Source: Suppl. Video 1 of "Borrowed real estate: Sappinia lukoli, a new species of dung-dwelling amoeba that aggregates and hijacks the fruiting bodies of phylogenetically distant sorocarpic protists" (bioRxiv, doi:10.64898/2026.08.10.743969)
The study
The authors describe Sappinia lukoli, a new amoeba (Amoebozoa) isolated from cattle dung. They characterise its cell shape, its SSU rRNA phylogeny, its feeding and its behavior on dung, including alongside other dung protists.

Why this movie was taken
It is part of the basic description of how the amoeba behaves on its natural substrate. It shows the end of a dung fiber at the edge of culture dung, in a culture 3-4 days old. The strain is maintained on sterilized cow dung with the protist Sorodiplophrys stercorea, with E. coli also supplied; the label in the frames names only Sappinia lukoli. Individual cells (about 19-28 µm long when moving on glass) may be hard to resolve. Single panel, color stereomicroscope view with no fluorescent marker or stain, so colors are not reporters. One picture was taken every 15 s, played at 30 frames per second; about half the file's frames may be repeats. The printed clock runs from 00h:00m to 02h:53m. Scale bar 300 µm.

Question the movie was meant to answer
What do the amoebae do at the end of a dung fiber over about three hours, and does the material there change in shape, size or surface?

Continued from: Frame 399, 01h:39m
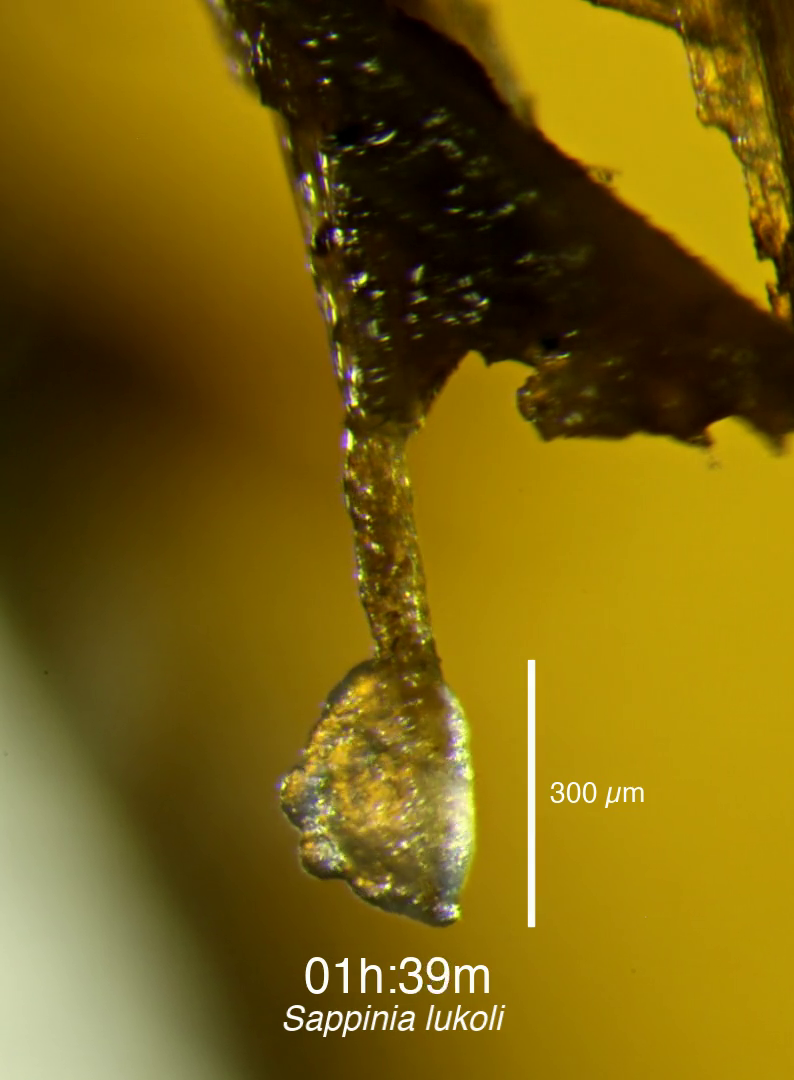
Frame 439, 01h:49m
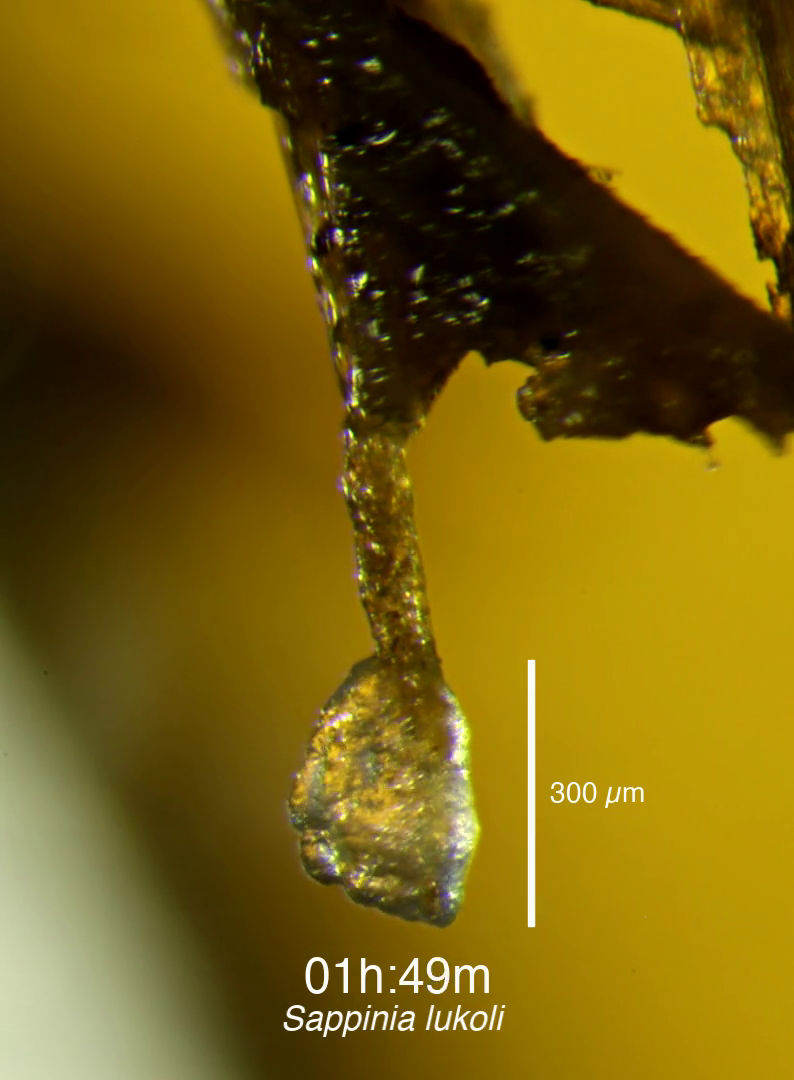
The mass is taking its two marginal knobs back in, so the split was a temporary rearrangement; "dividing" in my last note was too strong. The upper knob loses its sharp outline from about 01h:44m. Its outer edge draws in by roughly 10-15 µm while the flank above it hardly moves, leaving one long curve. Some amoebae probably crawled back from the knob into the adjoining mass. The lower knob changes less, remaining a low lobe behind a shallower notch, and the edge below it fills outward by about 10 µm.

Merging alone could be surface tension, and a thickening slime film could rebury two lumps. Neither readily explains the opposite margin, where the smooth curve sharpens over the same minutes into a small corner that persists, with a shallow hollow toward the end nub. Local pushing by cohering cells fits both changes better. The nub thickens again, while length and fiber attachment hold, so redistribution still outweighs any visible growth or loss.

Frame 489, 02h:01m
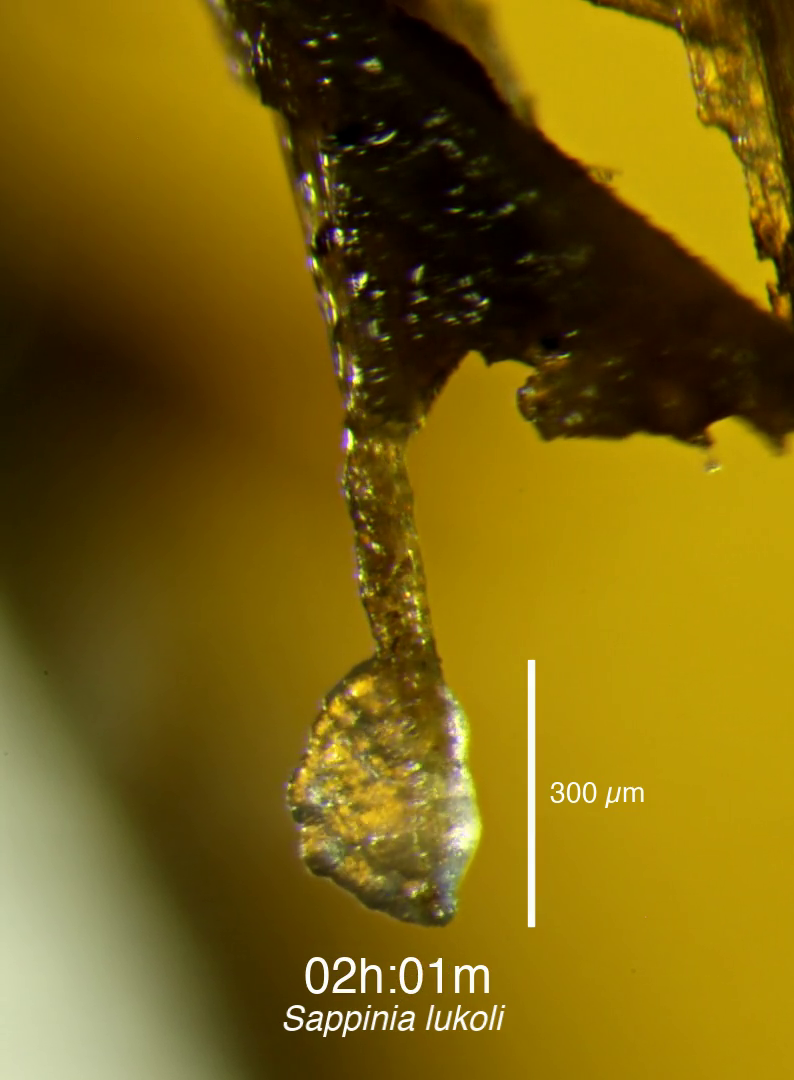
The mass has now absorbed its second knob, so both groups were temporary, as expected if amoebae keep joining and leaving clusters while staying in one cohesive body. From about 01h:53m the lower knob loses the groove and notch that set it off. By 01h:58m the scalloped edge below it has filled into a nearly straight slope, with only a low corner where the knob stood. Cells probably spread out of the knob along this edge, although surface tension in a soft film would smooth it too.

Smoothing is not general, however. A small point forms beside the surviving notch on the same flank around 01h:55m, then blunts. On the opposite margin the corner broadens into a fuller bulge as the hollow toward the end nub deepens and the nub tapers. Local pushing and withdrawal therefore still explain the whole better than passive rounding.

The surface turns coarser, with irregular patches and dark gaps, but no cell can be followed. Length and attachment hold, so net growth remains undetected after two hours.

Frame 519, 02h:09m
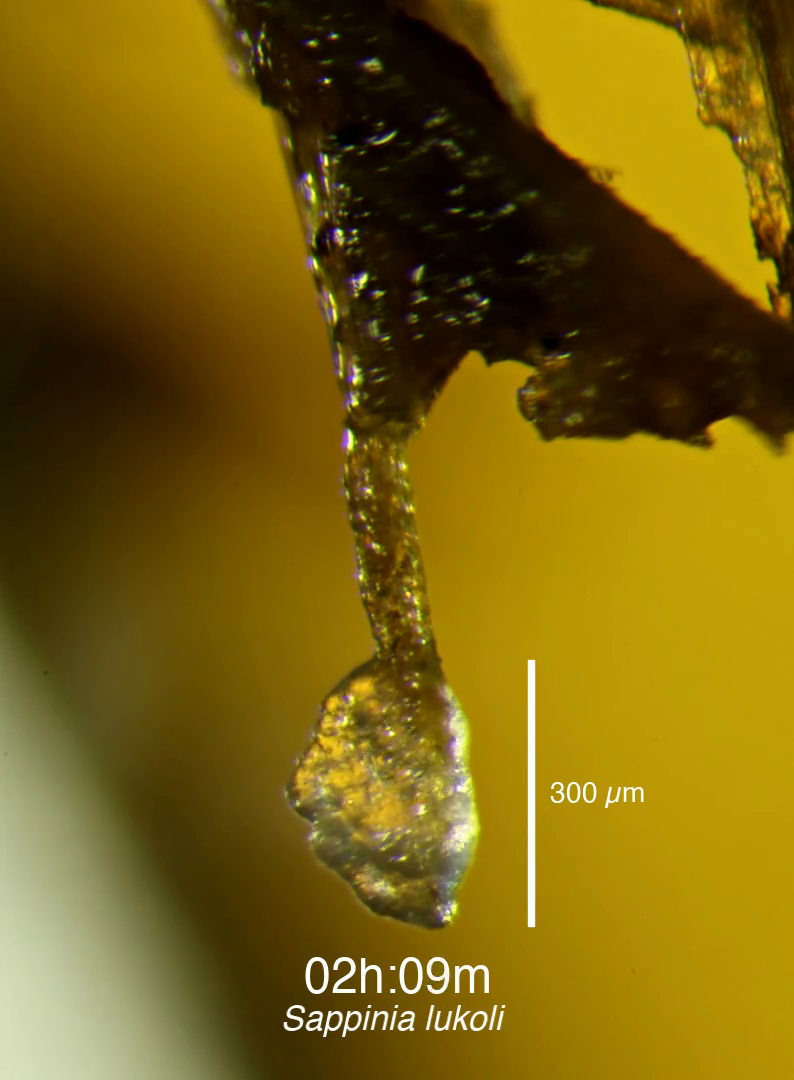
The mass is reorganising its lower third. Its cells are probably shifting as a cohesive sheet instead of building another knob. The low corner left by the second knob draws in by roughly 20 µm, while the flank above straightens. Between them, from about 02h:05m, the margin sharpens into a point above a notch. A relaxing passive film should blunt such a point, so local pulling or crawling remains the better explanation. Dark, obliquely folded relief spreads inward from the notch; cells may be more crowded there, but a change in surface tilt could look the same. Length and attachment hold.

A single cell-sized body moves down the glare-side edge of the fiber toward the mass until about 02h:06m, at nearly 20 µm per minute, probably one more amoeba approaching.

On the dung edge away from the mass, the stalked projection, which has filled out to a rounded tip some 10-15 µm across on a thin base, drops back onto the dung within about half a minute near 02h:03m-02h:04m. A dark bump appears at once where its base was. Its size, earlier drawing out and sudden collapse fit a standing amoeba coming down better than debris, although a tiny fruiting body of another protist toppling is not excluded.

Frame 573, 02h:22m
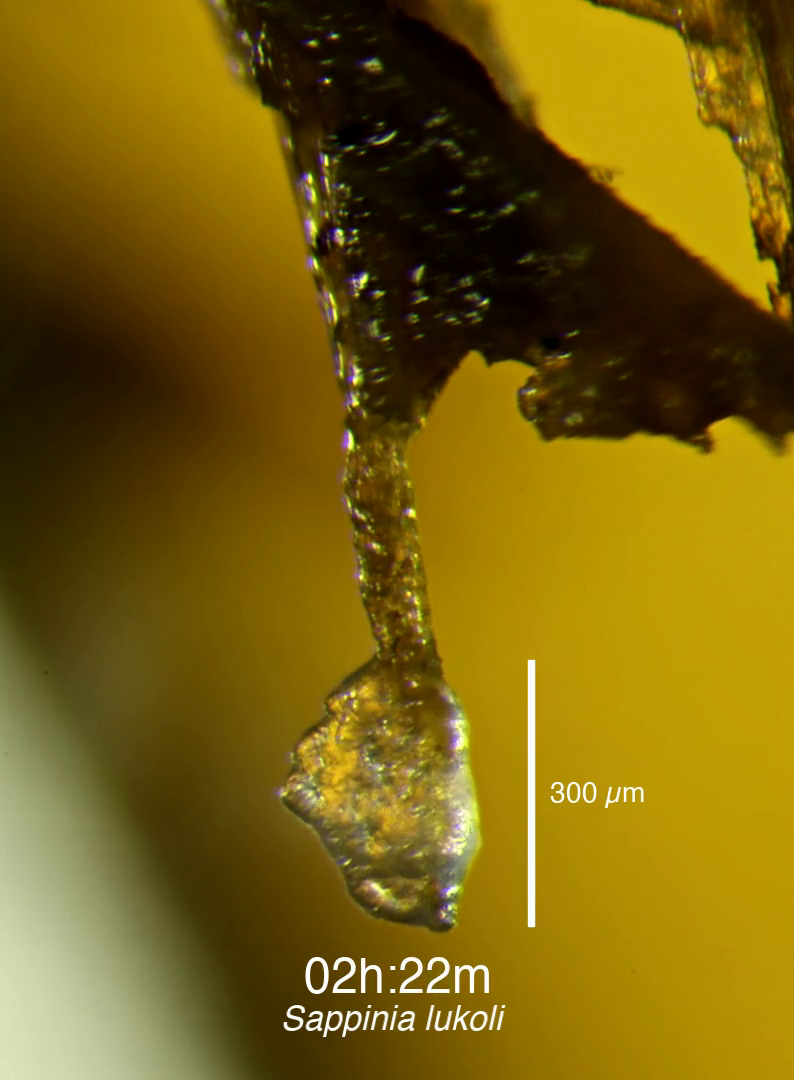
The mass keeps sharpening parts of its outline while smoothing others, as expected if its amoebae pull and crawl locally within a cohesive body. The marginal point reported earlier survives and is now a small knob. The notch below it disappears by about 02h:15m, and the flank there draws in by some 15 µm to form a smooth hollow. Cells may have moved away from this edge, which leaves the point more prominent, while the point itself advances by up to about 10 µm. Above it, a new step appears in the flank around 02h:15m-02h:18m and persists, leaving a small shoulder nearer the fiber. Surface tension should erase such a step, though drying or a stiff particle could hold it.

The folded relief also retreats toward the free end, leaving a compact rounded lobe beside the nub. Such mobility suggests a transient pile of cells or a shifting surface tilt, not a lasting thicker layer. Overall length and attachment hold, so redistribution remains clearer than growth, and no individual amoeba can be followed.

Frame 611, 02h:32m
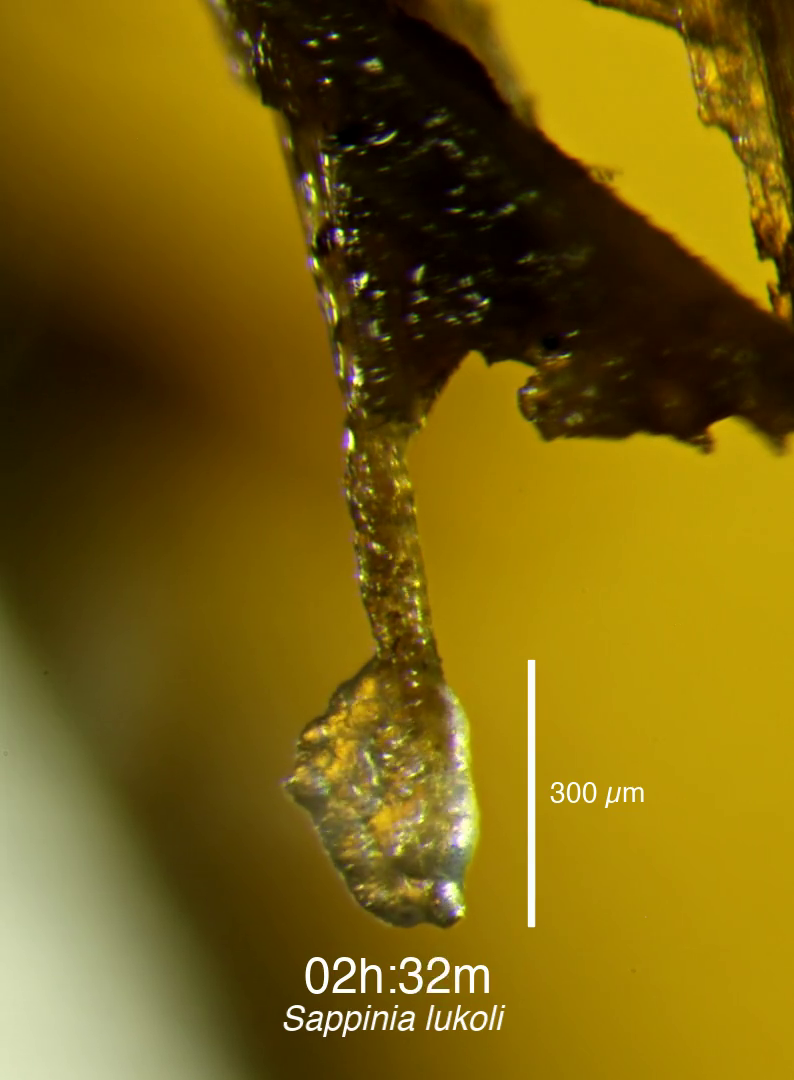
The mass keeps trading relief from place to place, as expected if its amoebae regroup locally while staying attached. The step near the fiber survives until about 02h:28m, then fades into a more even slope. The marginal knob loses bulk on its lower side and ends as a smaller point, so cells there have probably drawn back into the body.

The free end reorganises too. The compact lobe loses its boundary by about 02h:25m and blends into the lower flank, whereas the nub beside it rounds into a distinct knob roughly 30 µm across, set off by a dent. One lump merging while its neighbour becomes better defined is hard to explain by surface tension alone. The nub's slight sideways shift again suggests soft material around any fixed tip.

A lengthwise crease develops mid-body from about 02h:25m and persists, perhaps a boundary between groups of cells or only a surface fold. Length and attachment barely change. On the fiber, a cell-sized glint starts down the glare-side edge toward the mass at about 02h:30m, at roughly 20 µm per minute, probably another amoeba on the way in.

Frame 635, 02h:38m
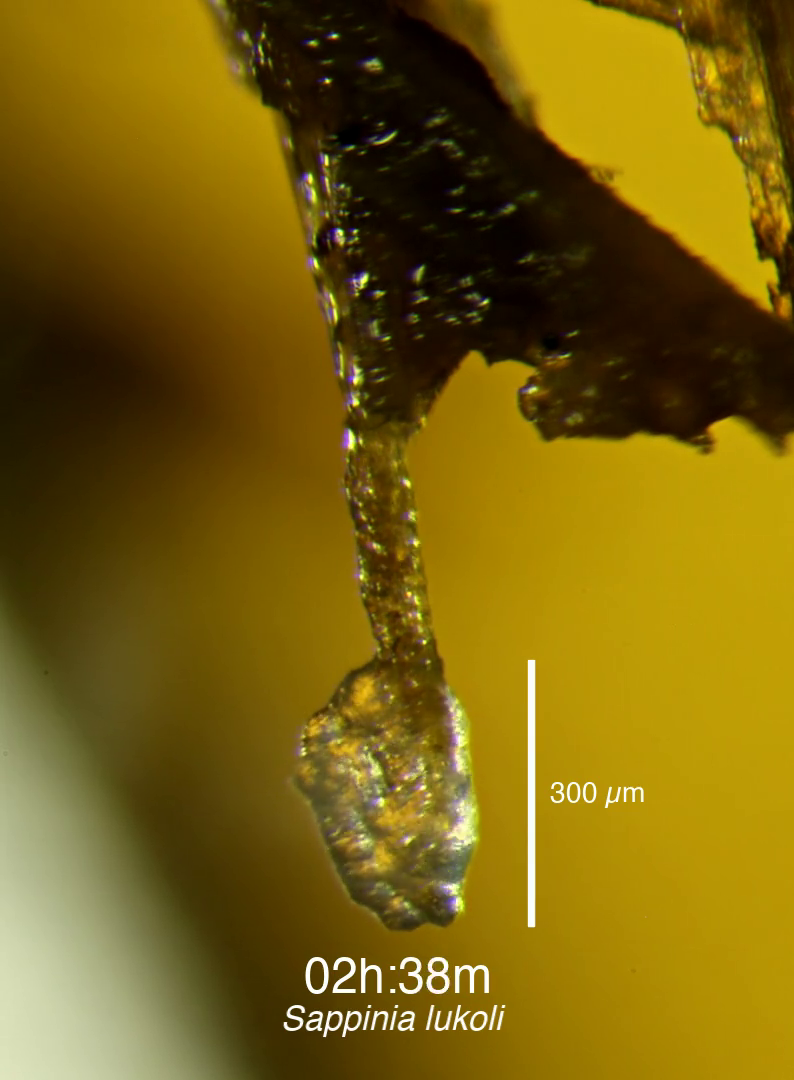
The mass takes its long-lived marginal point back in while new bumps form on either side, as expected if its amoebae keep regrouping at a cohesive edge. From about 02h:35m the point blunts and draws in by roughly 10 µm, about half a crawling cell's length. The flank above it forms a broad, blunt lobe, and by 02h:37m a step separates that lobe from a fuller shoulder beside the fiber. Cells could have crawled from the point into this flank, although no flow can be traced.

The glint that set out along the fiber continues down to the edge of the mass and is lost there at about 02h:35m. This again fits a single amoeba joining, with no visible change in the mass's size.

At the free end, the nub stays while the smooth edge beside it becomes scalloped and a notch now separates the two. Surface tension could blunt the point but should not create the step and notch, so local pulling still fits better. The mid-body crease lengthens toward the free end, which makes it more durable than most surface relief here. It could trace a buried fiber edge as well as a boundary between cell groups. Length and attachment hold.

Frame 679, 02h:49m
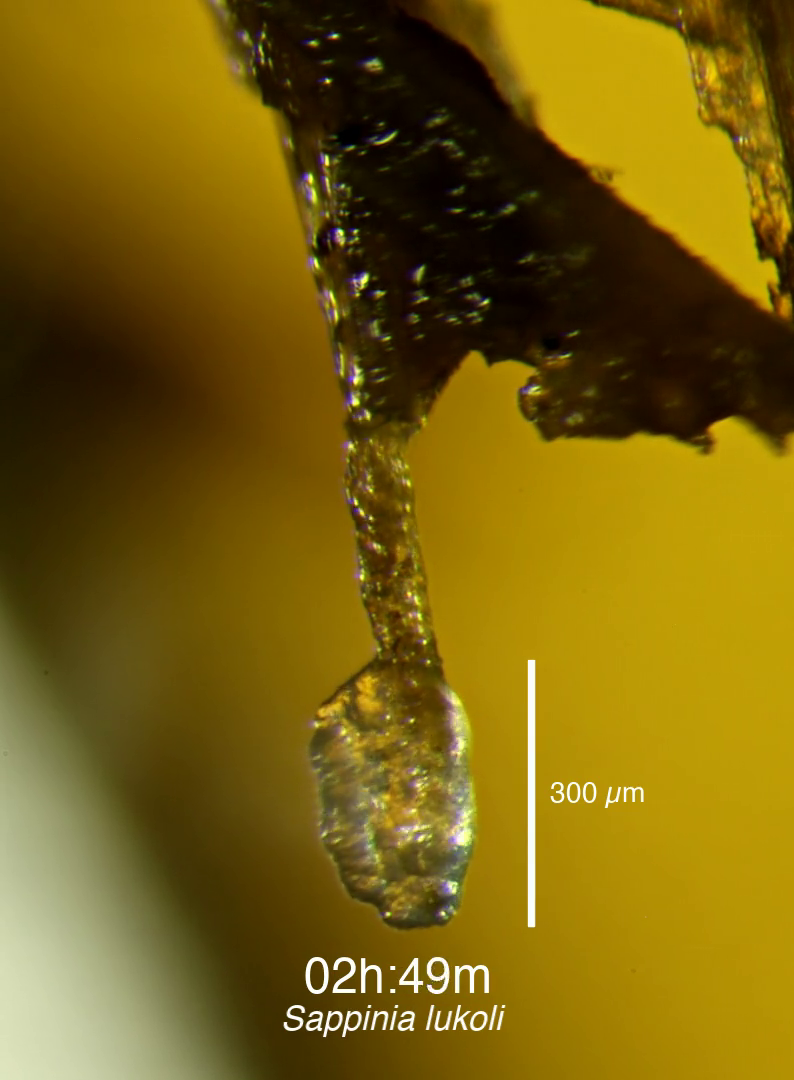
The mass is becoming more compact across its width, as its amoebae probably pull back from the edge and pack deeper into the body. The blunted marginal point is gone by about 02h:43m. The flank there ends some 15-30 µm further in, about one crawling cell's length, while the shoulder beside the fiber straightens into a slope ending at a corner. Length holds and the silhouette shrinks by about 5%, so cells may have moved into the depth of the mass, although slight drying would also narrow it.

Departure along the fiber is the less likely explanation: the one cell-sized body seen moving there travels toward the mass, down the glare-side edge from about 02h:38m to 02h:41m at some 30 µm per minute. The hidden face of the fiber could still carry cells away.

At the free end, the nub and its scalloped neighbour merge into one blunt lobe roughly 80 µm wide, set off by a new step. Merging fits surface tension, but the step fits local pulling better. The mid-body crease has shifted, becoming the edge of a finely ridged band along the flank, which weakens my suggestion of a buried fiber edge.

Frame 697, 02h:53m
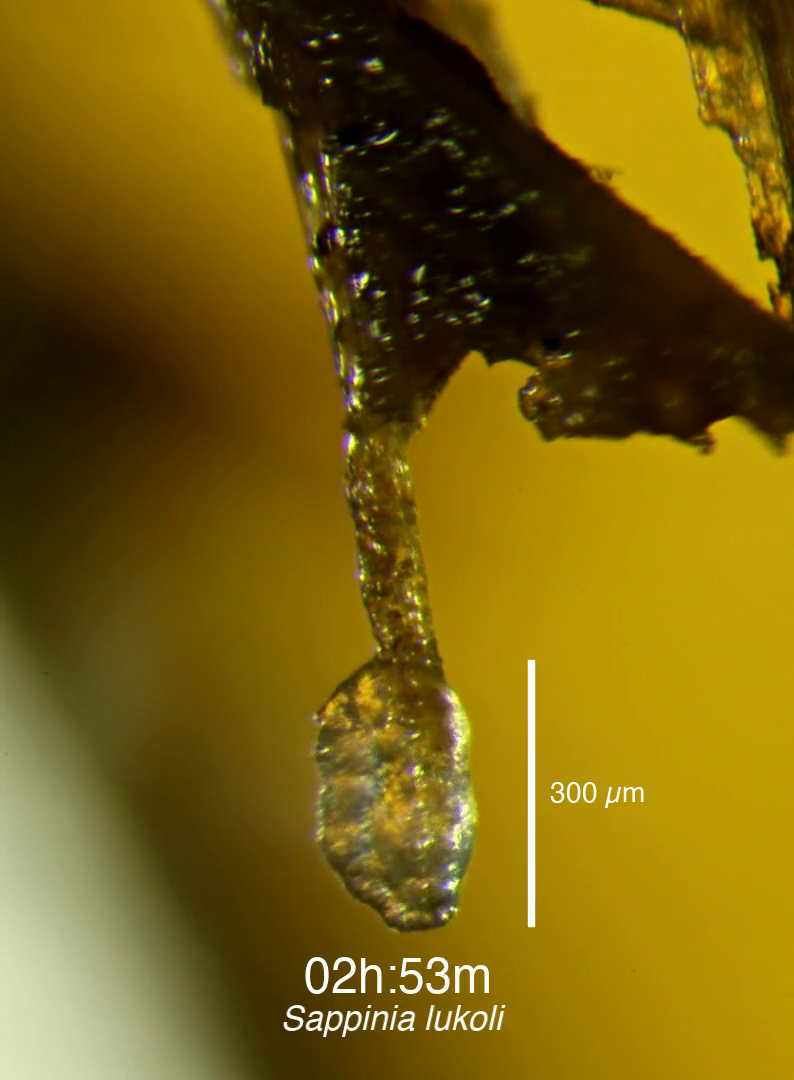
The mass is still remodelling as the movie ends, as expected if its amoebae keep crawling locally within a cohesive body. Just below the corner near the fiber, the flank draws in by about 6 µm, leaving the corner as a small, sharper point. Further down, the same flank fills outward and the step beside the end lobe softens into a slope, so material probably shifted along this edge. The finely ridged band breaks up by about 02h:51m-02h:52m into broader patches, some 30-50 µm across. These are too large for single crawling cells, so they could be small groups or folds in a shared film.

Over nearly three hours, outline and surface change repeatedly while the mass stays attached and about 300 µm long, ending roughly 10% narrower than it began. That pattern, with cell-sized bodies moving down the fiber toward the mass but none seen leaving, favours a living, persistent aggregate over passive slime. The movie does not resolve cells inside it, show how most of the mass assembled, or reveal whether it serves feeding, dispersal or moisture retention.

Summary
*Sappinia lukoli* amoebae, packed in the aggregate the study describes, keep reshaping a soft, cohesive mass at the fiber end and probably go on recruiting cells. The mass was already assembled at 00h:00m, about 300 µm long and 200 µm wide. Its surface pattern loses more than half its self-correlation in about two minutes while the dung stays fixed, a pace that fits cells crawling about one body length per minute, probably by actin-driven protrusion, while adhesion or a shared water film holds them together. It smoothed within 11 minutes, then kept forming and filling dents. From about 01h:00m a corner on the free flank grew into a knob (01h:10m), spread into a lobe (01h:25m) and split in two (01h:39m). Both knobs were absorbed by 02h:01m. A new point formed by 02h:09m, stood out at 02h:22m and was gone by about 02h:43m. From about 01h:01m, seven cell-sized bodies moved down the fiber's edges toward the mass at 10-30 µm per minute; none was seen moving away. The mass ended near 180 µm wide after reaching about 220-225 µm, with unchanged length. No cell inside it, feeding or division was seen.

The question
The movie answers most of it. The material clearly changes shape and surface: compare the angular mass at 00h:00m, the smooth flank at 00h:51m, two knobs at 01h:39m, the pointed flank at 02h:22m and the narrower body at 02h:53m. Texture shifts among coarse patches, streaks and fine grain. Size changes little: the silhouette shrinks about 6% by 00h:30m, recovers by 01h:25m and ends about 8% below its start. The amoebae stay massed at the tip and rearrange, and single cells probably join them. The clearest is a bump about 20 µm long that creeps down the fiber from 01h:11m and merges at the junction at about 01h:23m. Some other tracks fade about 50 µm short, so their entry is inferred. Their speed brackets that of a free *S. lukoli* cell in the feeding movie, nearly 20 µm per minute, but their identity is not proven. The first gathering came before filming, the fiber's hidden face could carry cells away, and *Sorodiplophrys*, bacteria or slime could contribute.

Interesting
Traffic along the fiber looks one-way. Seven tracks head for the mass in under two hours, and the same search finds none as clear in the other direction. Cells may follow the fiber, moisture or a signal from the aggregate. I am fairly confident of the direction, less of the cause. Labelled cells on fibers with and without a mass at the tip would test attraction.

The outline changes mainly on the flank that overhangs the fiber, where the edge wanders by about 4-13 µm, against 1-4 µm on the opposite margin. The fiber, perhaps buried along that side, may anchor cells there. The upper knob at 01h:39m and the point at 02h:22m also lie at almost the same place, although the margin smoothed between them. A hidden particle, or a site where cells repeatedly gather, could explain this. Confidence is high for the asymmetry, moderate for the recurrence, low for the causes. Optical sectioning and actin inhibitors would help.

A cell-sized projection on the dung edge draws out into a thin stalk by about 00h:50m, gains a rounded tip by 01h:39m, and collapses onto the dung within half a minute near 02h:03m-02h:04m. It is probably one standing amoeba, so solitary standing and massing may coexist. Confidence is moderate; higher magnification would decide.

